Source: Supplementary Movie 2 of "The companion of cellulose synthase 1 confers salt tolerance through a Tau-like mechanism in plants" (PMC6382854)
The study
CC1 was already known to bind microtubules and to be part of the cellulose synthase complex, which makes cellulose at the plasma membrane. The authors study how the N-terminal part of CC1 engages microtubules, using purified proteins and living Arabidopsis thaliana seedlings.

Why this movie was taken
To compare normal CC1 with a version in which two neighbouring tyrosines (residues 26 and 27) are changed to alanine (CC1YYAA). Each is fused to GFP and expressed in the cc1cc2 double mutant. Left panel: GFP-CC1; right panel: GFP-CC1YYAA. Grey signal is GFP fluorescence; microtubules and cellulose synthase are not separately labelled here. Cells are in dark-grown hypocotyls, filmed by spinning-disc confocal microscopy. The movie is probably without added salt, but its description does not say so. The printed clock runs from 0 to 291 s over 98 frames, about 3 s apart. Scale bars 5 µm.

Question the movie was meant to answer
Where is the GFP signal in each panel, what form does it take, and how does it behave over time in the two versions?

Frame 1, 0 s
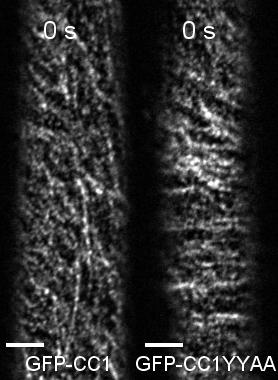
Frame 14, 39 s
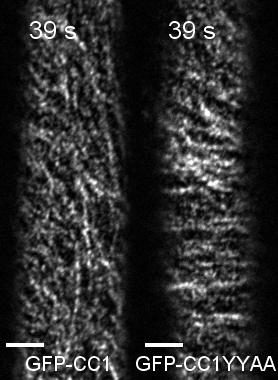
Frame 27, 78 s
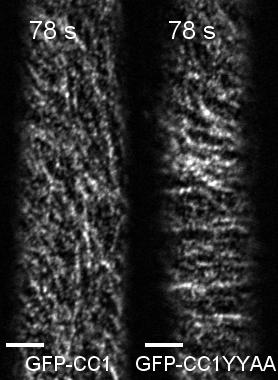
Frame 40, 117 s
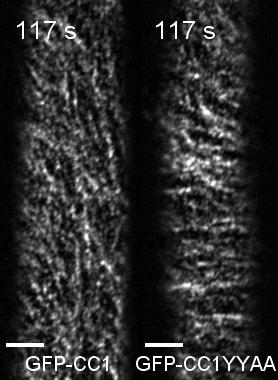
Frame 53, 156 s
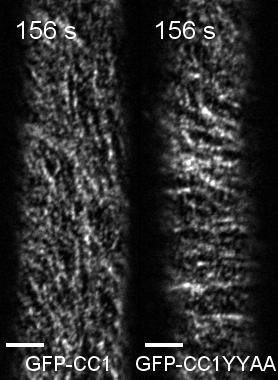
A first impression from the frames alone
Normal CC1 rows turn toward the long axis within five minutes. Lines in the upper cell steepen from about 28° to about 8° off the long axis (notes), and late frames show longer, nearly parallel lengthwise lines where oblique ones lay before. In dark-grown hypocotyls blue light is known to drive cortical arrays lengthwise, so repeated GFP excitation may itself be changing the tracks. The mutant, filmed under apparently similar conditions, keeps mostly transverse streaks. That difference in array response could be cell stage, light dose or genotype, and it would confound any comparison of movement.

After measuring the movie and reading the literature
Upper rows steepen in one normal CC1 cell
In the upper half of the one normal plant cell filmed, rows of a cellulose-synthase partner protein shift by about 17 degrees toward the cell's long axis within five minutes, while a figure in the same paper shows that the sideways rows of the mutant cell do not reveal where its microtubules lie.

What cannot be known comes first. The film holds one cell per genotype, no microtubule label in the normal cell, and no dark or light-dose control. The cause of any turning is therefore untested, and the only other movie is in vitro.

Within those limits, the first reader's observation holds. Cellulose synthase complexes usually travel along cortical microtubules, so rows of GFP-CC1 are an indirect map of the tracks. In the upper half of the one GFP-CC1 cell the rows move about 17 degrees toward the long axis in five minutes (interval 8 to 29; central strip 12). No single tile carries this (15 to 20 on leaving one out), and a separate Fourier measure goes from 30 to 7 degrees. Slanted signal more than halves as lengthwise signal nearly doubles; rotating the early image does not reproduce the late one. The foci's axis of movement turns by about 9 degrees. This looks like a change of routes, not a tilted cell.

Several measurements limit the claim. Only 11 of 15 tiles turn the right way (p 0.12), and the second half of the film is not significant alone. The lower half of the same cell shows no secure turn: its interval includes zero, and Fourier and motion axes stay put. Edges move by up to 4 or 5 pixels and the upper cell brightens late, so a small focus shift may add to the late change. It does not explain the first half, which gives 11 degrees before brightening.

The likeliest reading is local reorientation of microtubules with complexes following. Blue light is known to turn such arrays lengthwise, and 488 nm light was used. But the turn is running at frame 1 and is regional, so ordinary turnover is at least as plausible.

The comparison with the mutant fails as stated. Fig. 5d shows what by eye is the same CC1YYAA cell; its microtubules lie mostly lengthwise or oblique under transverse CC1YYAA rows. Transverse rows there say nothing about whether the array turned, and the paper reports this uncoupling. The upper halves of the two cells differ in turning by 14 degrees (2 to 26), the lower halves not at all; one cell each cannot assign this to genotype.

I did not find the turning in the text read, Fig. 5, Supplementary Fig. 7 or the review file. The nearest opened paper is PMC10095967. What is left as new is small: a like turn, seen through CC1, in part of one cell.

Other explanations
1. Ordinary array turnover or cell stage, no light effect (about 0.35, overlaps with track reorientation). For: running at frame 1; regional. Against: nothing measured.
2. Chance rearrangement of rows in one cell (about 0.15). For: 11 of 15 tiles, p 0.12; lower half not turning. Against: interval excludes zero, leave-one-out 14.7 to 19.9, steady trend.
3. Focus shift or cell roll (about 0.15). For: late brightening, edge shifts up to 4 to 5 px, smaller change (10.4 deg) in tiles that did not brighten. Against: the first half, before brightening, already gives 10.9 deg; sharpness flat; central strip turns.
4. In-plane rotation or display scaling (below 0.03). Against: rotation does not improve the match; trend survives blur, clipping and noise.
5. Movement along cellulose trails without microtubules (about 0.05 for GFP-CC1); a live option for the mutant rows.

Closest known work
Nearest opened: PMC10095967, blue-light reorientation of dark-grown Arabidopsis hypocotyl arrays to longitudinal by severing-driven growth of a new population. Same tissue and direction; it is a microtubule model, not CC1. Left as new: only that CC1 rows in part of one cell show a like turn within 5 min, without proof of microtubules or light.
PMC10756542 (opened): same response, katanin and SPIRAL2; a structural study.
PMC8211667 (opened): cites katanin and blue light; other question.
PMC6651120 (opened): kept hypocotyls in green light or darkness to avoid light effects on array angle, a precedent for the reader's concern.
PMC9477734 (opened): pom2 partly decouples complexes from microtubules; other protein and cell type.
PMC6382854 (source, opened): uncoupling in YYAA.
From memory only, not found by search: rotating cellulose synthase trajectories and autonomous guidance in hypocotyls, which would make this expected.

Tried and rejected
Rejected as full explanations: in-plane rotation, drift, blur, clipping, noise, cell edges (central strip), one dominating tile (leave-one-out). Not rejected: a small focus change adding to the late part. A turn in the lower half was tested four ways and is not established: per-frame slope 3.6 deg/min with edges, 1.1 in the centre. A drift script failed and was rerun. Searches for papers on rotating synthase trajectories and CLASP-dependent reorientation did not return those sought.

